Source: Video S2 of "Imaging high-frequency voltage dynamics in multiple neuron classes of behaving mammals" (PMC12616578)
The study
The authors build optical instruments (TEMPO) that record membrane voltage from chosen neuron types in mice, using a fluorescent voltage indicator plus a voltage-insensitive reference (mRuby2) to remove blood-flow and motion artifacts.

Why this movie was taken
It is a high-speed recording (probably 300 frames per second) over a narrowed field of one cortical hemisphere, through a glass window, under ketamine-xylazine. The indicator is ASAP3, in either layer 2/3 pyramidal cells (Cux2-CreERT2) or parvalbumin interneurons (PV-Cre); the frames do not say which. Maps show -ΔF/F: red is depolarised, blue hyperpolarised. Top map: labelled raw (scale -10 to 10). Middle map: filtered at 35-100 Hz (gamma; -0.5 to 0.5). Black outlines mark brain areas; V1, S1 and M1 are labelled. Posterior is left, medial is up. Bottom: raw and gamma-filtered traces in two greens, apparently from the matching crosses in V1; a dashed line marks the current time. Scale bars 1 mm and 50 ms. The clock runs from 1 to 434 ms.

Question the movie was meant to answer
How do the raw and gamma-filtered voltage signals vary across cortex and over time?

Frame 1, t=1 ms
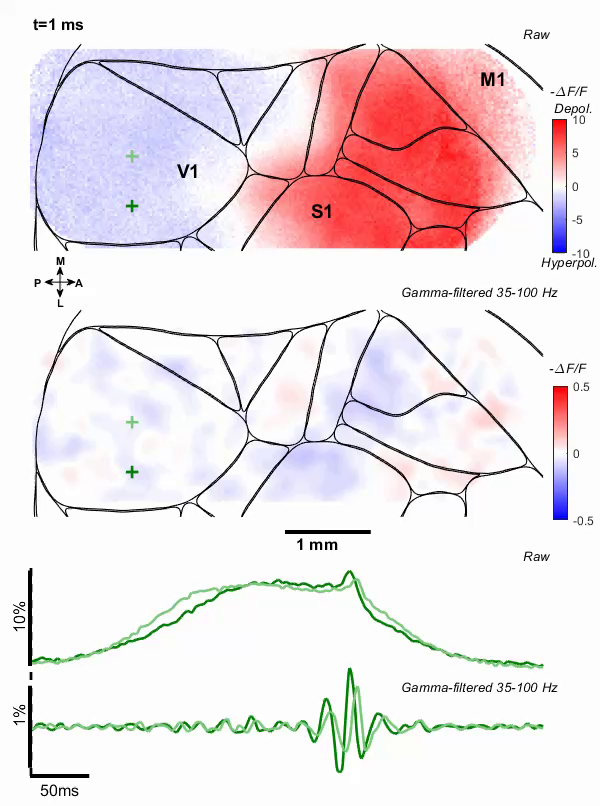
The system is a patch of mouse cortex in which one genetically chosen class of neuron, either layer 2/3 pyramidal cells or parvalbumin interneurons, carries ASAP3 in its membrane. ASAP3 dims on depolarisation, hence the inverted scale. Each pixel pools many cells, so it mostly reports shared membrane potential rather than individual spikes. Under ketamine-xylazine, cortical networks are known to alternate between depolarised, active up states, sustained by recurrent excitation, and quiet down states, often spreading as travelling waves. Gamma rhythms are generally attributed to fast inhibition from parvalbumin cells, alone or in loops with pyramidal cells. The experiment asks where and when such fast rhythms ride on the slow wave.

At 1 ms the hemisphere is split between these states. Neurons in S1 and in the areas between it and M1 are strongly depolarised, M1 itself only about half as much, while V1 is slightly hyperpolarised, with a graded border between them. This fits an up state occupying the cortex in front of V1, though one frame cannot show its direction of travel. Gamma is weak and patchy even in the depolarised region, so depolarisation alone is not accompanied by strong gamma here. The V1 traces, already drawn in full, begin at baseline; they show a slow depolarisation to come, with a brief gamma burst near its end, around 270-275 ms.

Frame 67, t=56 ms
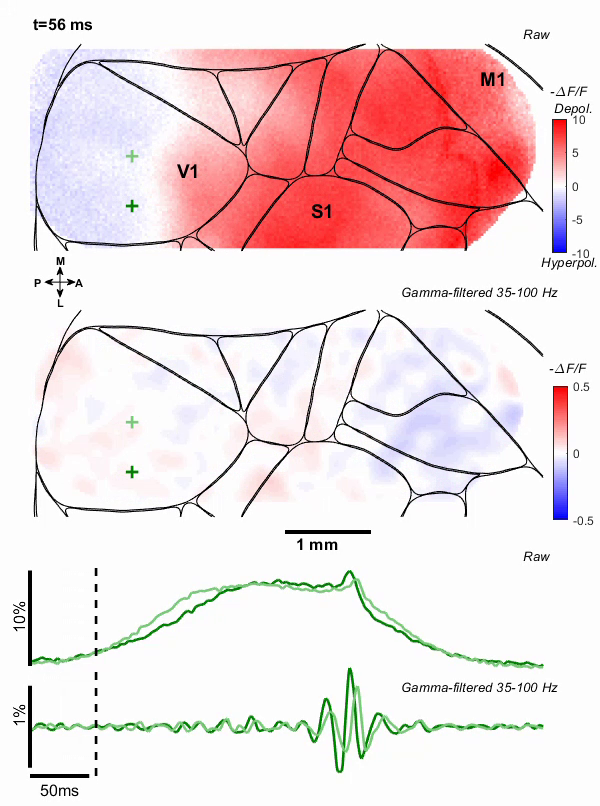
The up state is expanding backward into visual cortex. Its depolarised edge moves from the S1-V1 border to mid-V1, roughly 1 mm in 55 ms, or about 20 mm/s, a little below the 26-30 mm/s reported for slow waves in other mice under ketamine [PMC7189682]. It advances through anterior V1 and, slightly later, along the medial margin, leaving the areas between them less depolarised. M1 also fills in, so the state spreads in both directions.

S1 neurons stay depolarised after the edge passes, making this a broad plateau rather than a brief pulse. Yet S1 already peaks between about 20 and 35 ms, and its lateral and anterior neurons have begun to ease by 56 ms, while V1 is only starting to be recruited. Such a pace is slower than typical horizontal axon conduction, so probably each patch must be driven by its neighbours until its own recurrent excitation takes over; thalamic or long-range input could also contribute. Posterior V1 remains slightly hyperpolarised, and the traces at both sites are only beginning to climb.

Gamma stays weak. Patches in S1 and near M1 reverse sign repeatedly without a sustained build-up, and no gamma burst accompanies the advancing edge. Entry into the up state therefore does not recruit strong gamma here.

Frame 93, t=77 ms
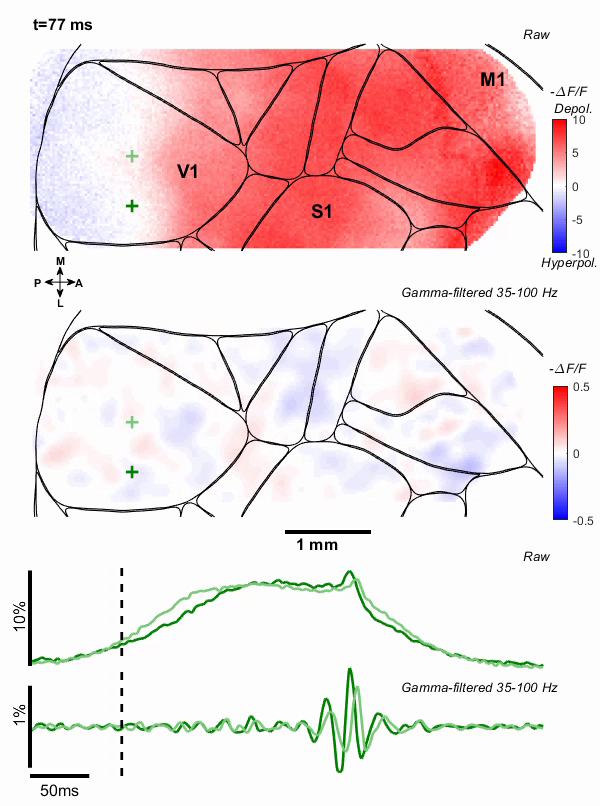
Visual cortex is being recruited further into the up state, but its edge no longer advances evenly. Near the medial site and toward the medial margin it moves another 0.3-0.6 mm in 21 ms, keeping its earlier pace or slightly faster. In lateral V1 it gains only 0.1-0.2 mm, so it nearly stalls there. Neurons at both marked sites have climbed out of their initial hyperpolarisation to near zero, while the far posterior cortex remains slightly hyperpolarised. The areas between V1 and the medial margin, which had lagged, are filling in.

The two V1 traces accordingly begin to separate here, with the medial site rising faster. Each site takes over 100 ms to climb, so the edge is a broad gradient rather than a sharp front. This probably reflects a gradual build-up of synaptic drive and staggered recruitment of the many cells pooled in each pixel.

At the other end, lateral and anterior S1 neurons have lost roughly a third of their peak depolarisation, so this part of the up state is already waning while V1 is still entering it.

Gamma remains weak. S1 swings from positive to negative within about 10 ms, a gamma-like pace, but band-filtered noise could look similar, and neither V1 site shows a burst.

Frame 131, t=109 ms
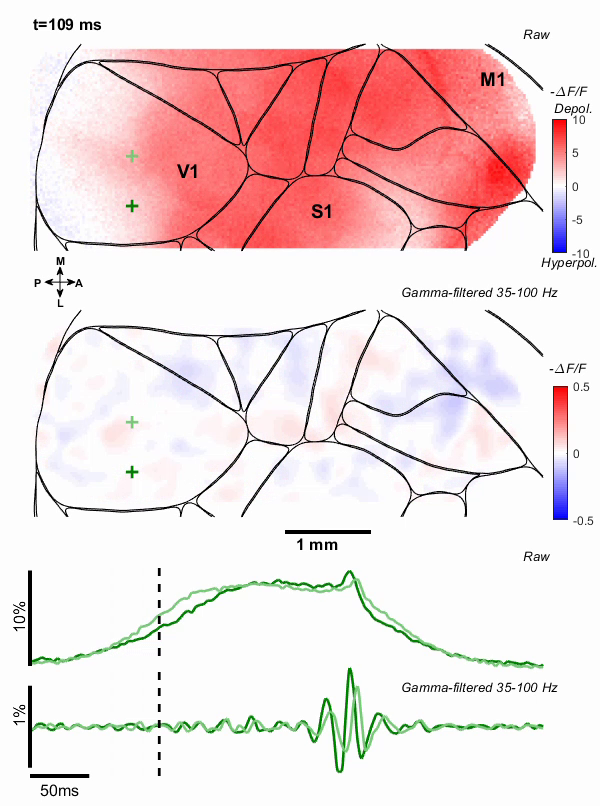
Visual cortex continues to enter the up state, but no longer along an even front. Depolarisation now reaches back through the medial V1 site as a tongue, while cortex around the lateral site stays closer to zero. The medial trace leads by roughly 20 ms, though the sites are only about 0.6 mm apart. Probably local differences in horizontal connections, thalamic drive or excitability bring some neurons past the point where recurrent excitation takes hold sooner than others. Far posterior cortex has also lost most of its slight hyperpolarisation, so drive is rising broadly ahead of the tongue.

Behind the edge, S1 is clearly repolarising while V1 is still being recruited. Lateral and anterior S1 neurons have lost half or more of their peak depolarisation, central S1 about a third and M1 about a quarter. A focus at the anterior end of M1's lateral border stays strong. The up state is therefore moving backward as well as spreading, with each region probably staying up for a limited time.

Gamma remains weak: a patch near M1 flips from positive to negative within about 10 ms, without growing, and both V1 sites stay near baseline despite their steady depolarisation.

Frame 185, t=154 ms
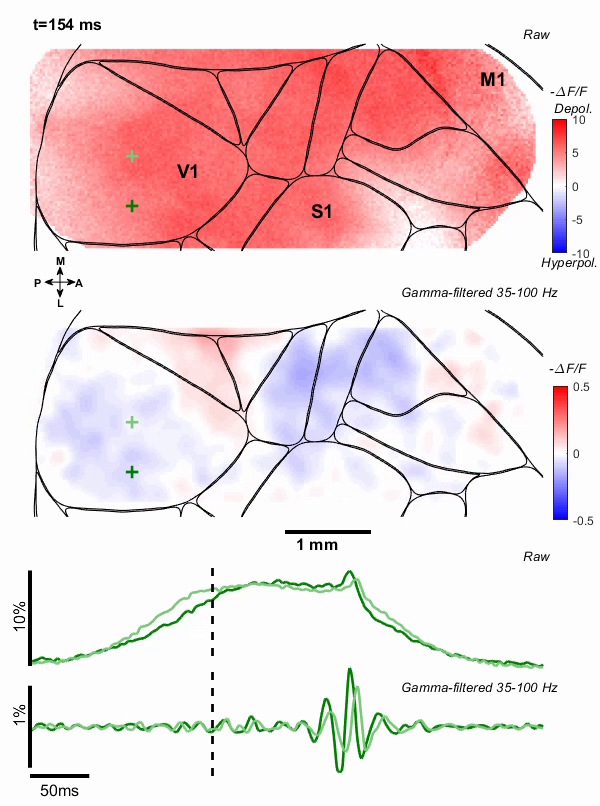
The up state now takes over nearly all of visual cortex. Depolarisation widens from the medial tongue, engages the lateral site and reaches posterior V1, whose neurons had been near rest at 109 ms but are now clearly depolarised, though not yet fully. Medial V1 levels off by about 140 ms while the lateral site is still climbing, so the gap between them is closing. Probably recurrent excitation at the medial site is now balanced by inhibition, capping the depolarisation.

Anterior cortex is retreating: the focus at M1's lateral border has lost about a third of its depolarisation since 109 ms, and neurons in the most anterolateral part of S1 are back near zero. Central S1 holds steady, so most of the field remains up.

Gamma is still small but is becoming more organised. Much of V1 changes sign together roughly every 9-10 ms, about 50 Hz. By 154 ms a broad medial patch between V1 and M1 is negative while its posterior neighbour is positive, the reverse of 8 ms earlier. Local inhibitory loops may be starting to synchronise within the established up state, in opposite phase between neighbouring areas, although so few cycles are only suggestive.

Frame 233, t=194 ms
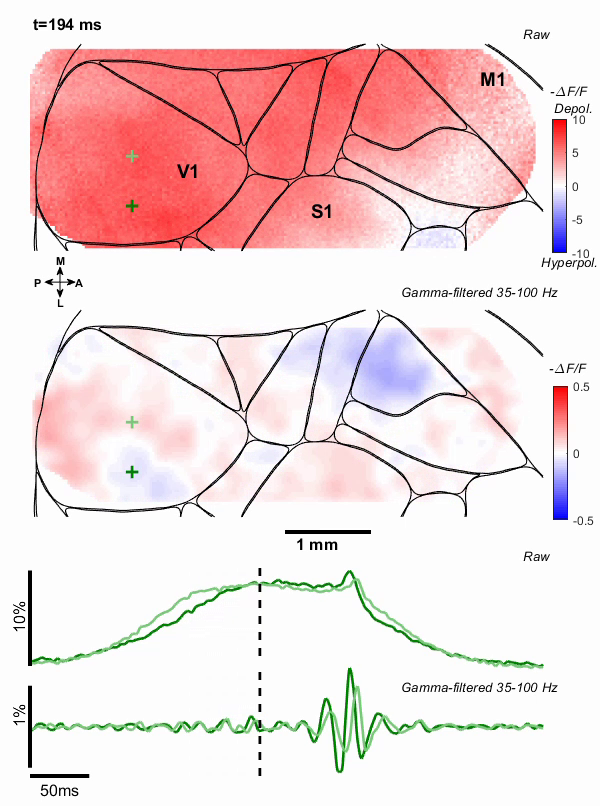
The up state has shifted backward: V1 reaches its plateau while anterolateral cortex leaves the state. Lateral V1 catches up with medial V1 and is now among the most depolarised territory, with the two sites level. Meanwhile S1 repolarises from its lateral, anterior side, and the pale zone beyond it dips slightly below zero. Anterior neurons were depolarised first and are now repolarising first, consistent with a broad travelling wave. Accumulated adaptation currents, synaptic fatigue or waning drive could each end the state there.

Gamma is still small, but the medial patch toward M1 reverses sign repeatedly, with negative phases near 154, 174 and 194 ms, or about 50 Hz. In V1, a positive focus forms around the lateral site at 187 ms; by 194 ms it is negative, with positive cortex around it. This hints at outward spread from lateral V1, but one weak cycle could also be chance. Plateau neurons are probably being paced by rhythmic inhibition, engaged locally rather than everywhere depolarised.

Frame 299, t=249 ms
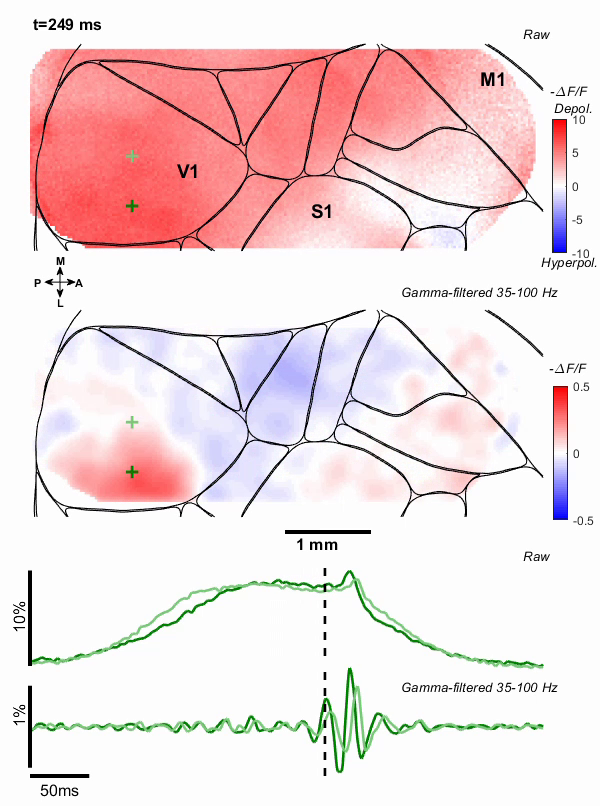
Neurons in lateral V1 now enter a local gamma rhythm while their mean depolarisation stays on the plateau. Until about 225 ms the strongest rhythm is elsewhere, in the medial patch toward M1, which alternates at about 50 Hz. Then weak alternation in V1 sharpens into a positive focus at its anterolateral edge at 231 ms. A stronger negative phase follows at 240 ms, then a still larger positive one at 249 ms that reaches back over the lateral site and toward the medial one. One cycle takes about 18-20 ms, or 50-55 Hz. In the unfiltered voltage these cycles are ripples of only 0.2-0.5% on the plateau. Growth without extra depolarisation suggests rhythmic inhibition is synchronising cells that are already active, though a new local input could have triggered it.

The medial site lags the lateral by about 3 ms over 0.6 mm, roughly 200 mm/s but uncertain, since this is about one sampling interval at 300 frames per second. It is still far faster than the slow wave and compatible with conduction along horizontal axons. The earlier hint of spread from lateral V1 gains support, though this burst begins more anteriorly.

The medial patch alternates opposite to V1 and weakens by 249 ms as the V1 rhythm grows, so it may be weakly coupled or independent. Anteriorly, repolarisation continues in S1.

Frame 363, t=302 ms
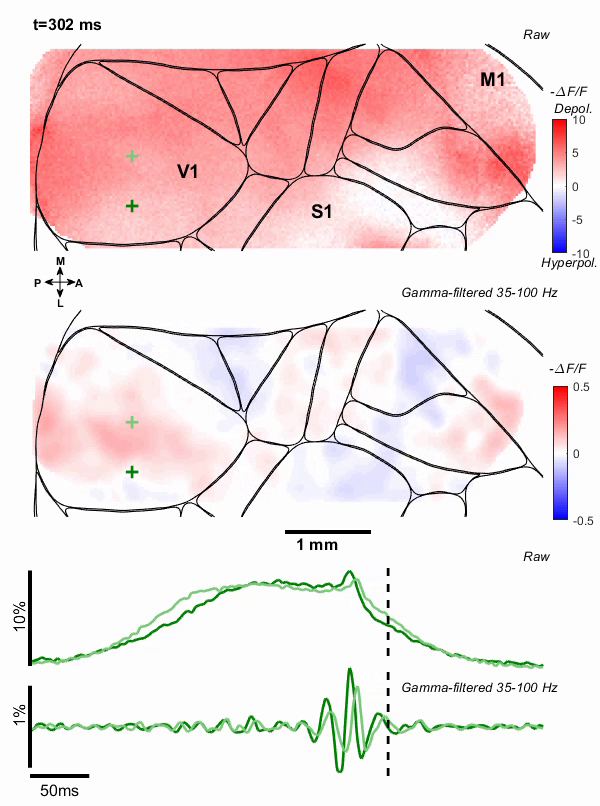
V1 neurons produce one sharp, travelling depolarisation, then leave the up state. It peaks at V1's lateral edge at about 269 ms, at the lateral site at 268-271 ms and at the medial site by 275-277 ms, rising about 1% above the plateau, and reaches anterolateral V1 at nearly the same time as the medial site. The 5-7 ms lag gives about 100 mm/s, within the 80-150 mm/s attributed to long horizontal connections in mouse V1 [PMC4521781]. The wave stays mostly within V1, so horizontal axons probably carry it between local loops.

The gamma map adds hyperpolarising phases before and after this peak, at 258-266 and 280-285 ms, along the same path. The unfiltered voltage dips only 0.2-0.4% beforehand, and a band-pass filter given one peak followed by a steep fall produces similar phases, so they do not show strongly hyperpolarised neurons. The secure rhythm is the small ripple near 250 ms and the large peak 20 ms later.

Repolarisation starts abruptly: within about 20 ms of the peak the lateral site loses over a third of its depolarisation, and both sites reach about half plateau by 302 ms, lateral first. GABA-B receptors help end up states in vitro [PMC7984206]; here inhibition or adaptation could act, and the wave's causal role is unproven.

Meanwhile, neurons at M1's lateral border depolarise again strongly and a lateral patch beside S1 slightly, probably beginning a new up state, with only weak gamma.

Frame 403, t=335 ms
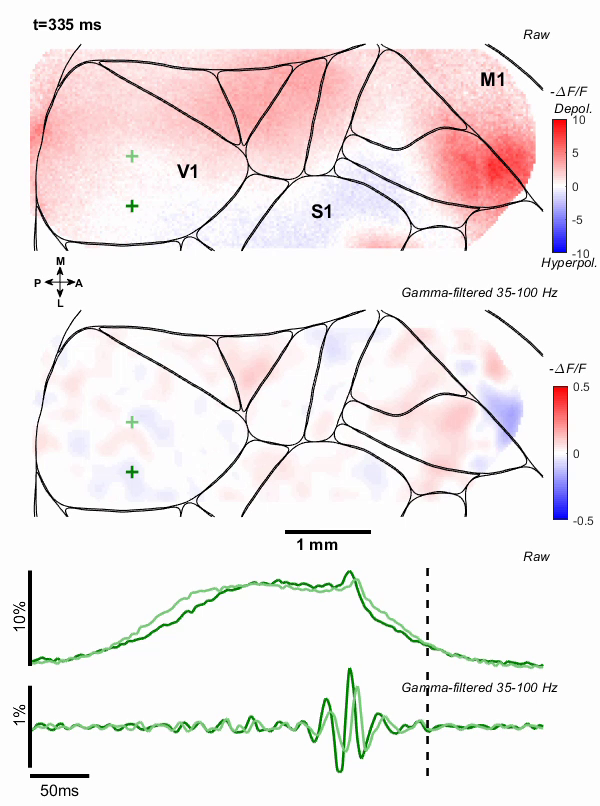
V1 neurons are completing their exit from the up state while a separate population at M1's lateral border enters one. Both V1 sites fall to about a quarter of plateau by 335 ms and converge, because the medial site catches up with the earlier lateral fall. Repolarisation advances from the lateral side: the lateral site is half repolarised at about 295-300 ms and the medial site 15-17 ms later, roughly 35-40 mm/s. S1 and the adjoining lateral border of V1 reach or dip slightly below zero, while posteromedial V1 and the medial areas are still fading. The gradual decline suggests that recurrent drive is collapsing patch by patch, with adaptation or residual inhibition perhaps producing the undershoot.

At the anterior end of M1's lateral border, neurons depolarise more strongly and over a somewhat wider area, supporting a new up state there. The lateral patch beside S1 stops growing by about 313 ms and is fading by 335 ms.

Gamma follows this shift. A last weak negative phase crosses V1 from the lateral site at 308 ms to posteromedial V1 by 319 ms, but the unfiltered voltage falls smoothly there, so this may be mostly the filter's echo of the abrupt repolarisation. The M1-border focus alternates roughly every 20-25 ms (40-50 Hz), hinting at local inhibitory pacing, though it is much weaker than the V1 burst.

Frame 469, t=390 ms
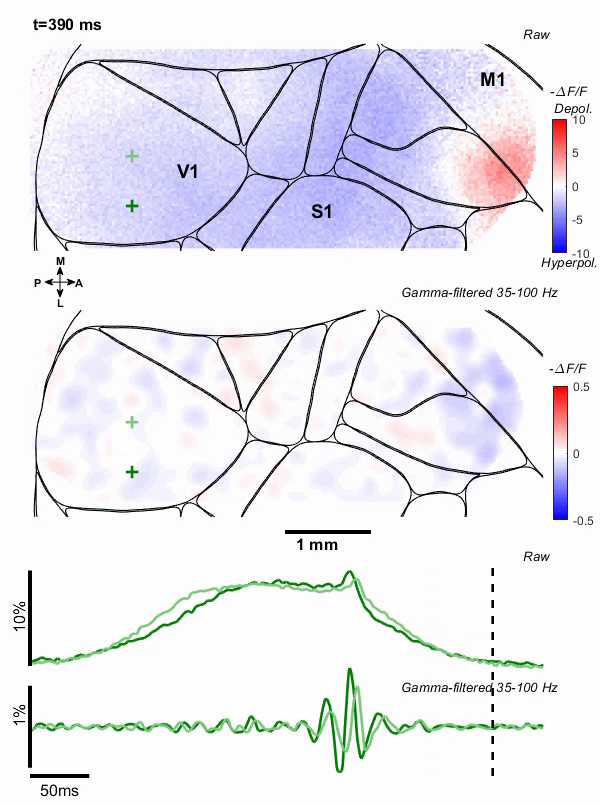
Most of this cortex has now entered the down state, and the up state at M1's lateral border fails to re-ignite it. Hyperpolarisation spreads from S1 into lateral V1 by 354-363 ms, then through posterior and medial areas. Both V1 sites settle near their starting level, so they have returned to a down state rather than falling far below it. The deepest hyperpolarisation lies between S1 and M1. Lost recurrent excitation probably explains most of this, with lingering adaptation currents adding to it.

The M1-border population stays depolarised but its area contracts toward the anterior edge after about 354 ms, and it weakens sharply after about 370 ms. The patch beside S1 disappears. The later up state therefore remains local, perhaps because recently active neighbours are still refractory.

V1 gamma is silent. Gamma at the M1 border continues weakly at about 40 Hz: negative phases at the anterior edge near 337 and 367 ms appear about 0.7 mm farther back 3-6 ms later. This suggests backward travel at 100 mm/s or more, similar to the V1 wave, though through only a few cycles.

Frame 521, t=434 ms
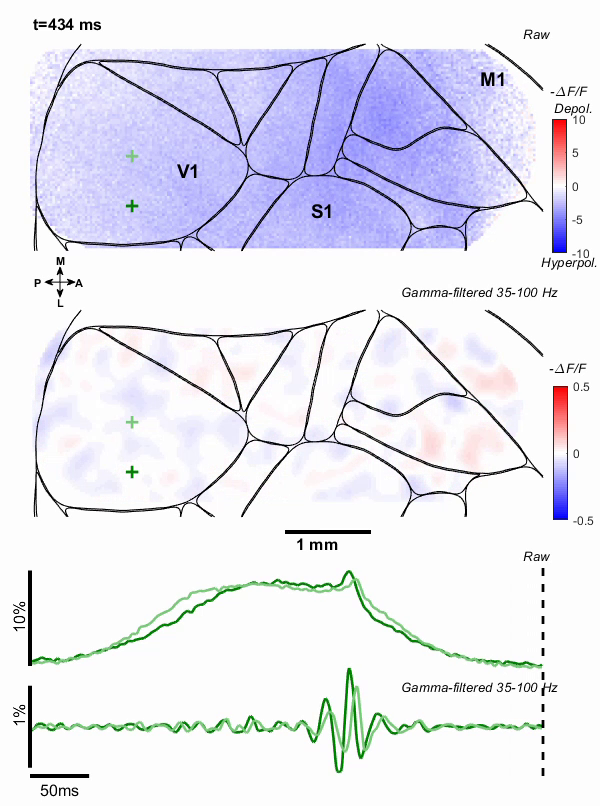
The last active population, at the anterior end of M1's lateral border, now drops out of the up state, leaving the whole imaged field in a down state. Its depolarisation fades and contracts toward the anterior edge, is barely present at 412 ms and is gone by 426 ms. Its neighbours end up hyperpolarised, most deeply between S1 and M1. Recurrent excitation in so small an active patch probably can no longer sustain itself beside quiet neighbours, although the activity could also have moved beyond the window. V1 stays close to its starting level.

Gamma there fades with the depolarisation. The anterior edge is negative at 390 ms, positive at 398 ms and weakly negative at 412 ms, roughly 45 Hz, then breaks into small, unsynchronised patches. This fits local inhibitory pacing that needs active neurons, but such a weak signal remains tentative.

Overall, the slow state sweeps widely at about 20 mm/s, whereas the strongest gamma-band event is one brief, faster wave within V1 at the end of its plateau, mostly a single sharp depolarisation preceded by small ripples. Depolarisation may permit gamma, but does not by itself produce it.

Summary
Cortical neurons shift together between depolarised up states, probably sustained by recurrent excitation, and quiet down states; faster rhythms, probably paced by inhibition, can ride on top. At 1 ms, S1 and the areas between it and M1 are already depolarised while V1 is slightly hyperpolarised. The up state then expands backward at about 20 mm/s, nearly stalling in lateral V1, and reaches the medial V1 site about 20 ms before the lateral one. S1 peaks by about 35 ms and is well into repolarisation by 109 ms, long before V1 fills at about 194 ms. Late in the V1 plateau, small 50-55 Hz ripples from about 231 ms lead to one sharp depolarisation near 270 ms, which travels from lateral to medial at roughly 100 mm/s. V1 then repolarises, abruptly at first and lateral site first, reaching about a quarter of plateau by 335 ms. Meanwhile neurons at M1's lateral border depolarise again, but this activity stays local and is gone by 426 ms. By 434 ms the imaged field is in a down state. Adaptation, synaptic fatigue or inhibition could each end the activity; the movie cannot separate them.

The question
The movie answers this clearly for one episode, but only partly as a general rule. Raw voltage varies slowly and widely: depolarisation moves from the cortex in front of V1 (1 ms) through V1 (109-194 ms), then recedes (335-434 ms), with V1 changing by about 8%. Gamma is smaller, patchier and briefer. The strongest gamma-band signal occurs in V1 at 240-290 ms, at about 1.3% peak to peak, while equally depolarised S1 at 1 ms shows little. The 249-275 ms frames and paired traces show its travel. In the raw voltage, however, it is mainly a 250 ms ripple and one larger peak 20 ms later; filtering a peak and steep fall creates most of the cycles around that peak. Weaker rhythms appear near 50 Hz in the medial patch beside M1 (about 150-240 ms) and near 40 Hz in the second activation (335-398 ms). One episode cannot show how typical this is.

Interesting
1. Lateral V1 enters the up state later yet leaves earlier than medial V1, staying above half plateau for about 170 rather than 205 ms. This is clear in the traces, and it argues against each site simply timing out after a fixed duration. The sharp depolarisation just before exit also leads laterally, so the inhibition it recruits might help end the state; that link is a guess. Many episodes, plus optogenetic silencing or driving of parvalbumin cells late in the plateau, would test it.

2. Slow depolarisation and the fast wave cross V1 in different directions and about fivefold apart in speed. I am fairly confident for this episode. Slow spread may need local recruitment, while the fast wave moves at a pace reported for horizontal connections in mouse V1 (80-150 mm/s) [PMC4521781]. Recording both cell classes together and blocking thalamic or horizontal input would help.

3. Renewed depolarisation at M1's border fails to invade recently active cortex, which may be refractory. I am only moderately sure, since weak drive would look similar. Stimulating this site at varied delays after an up state would distinguish them.

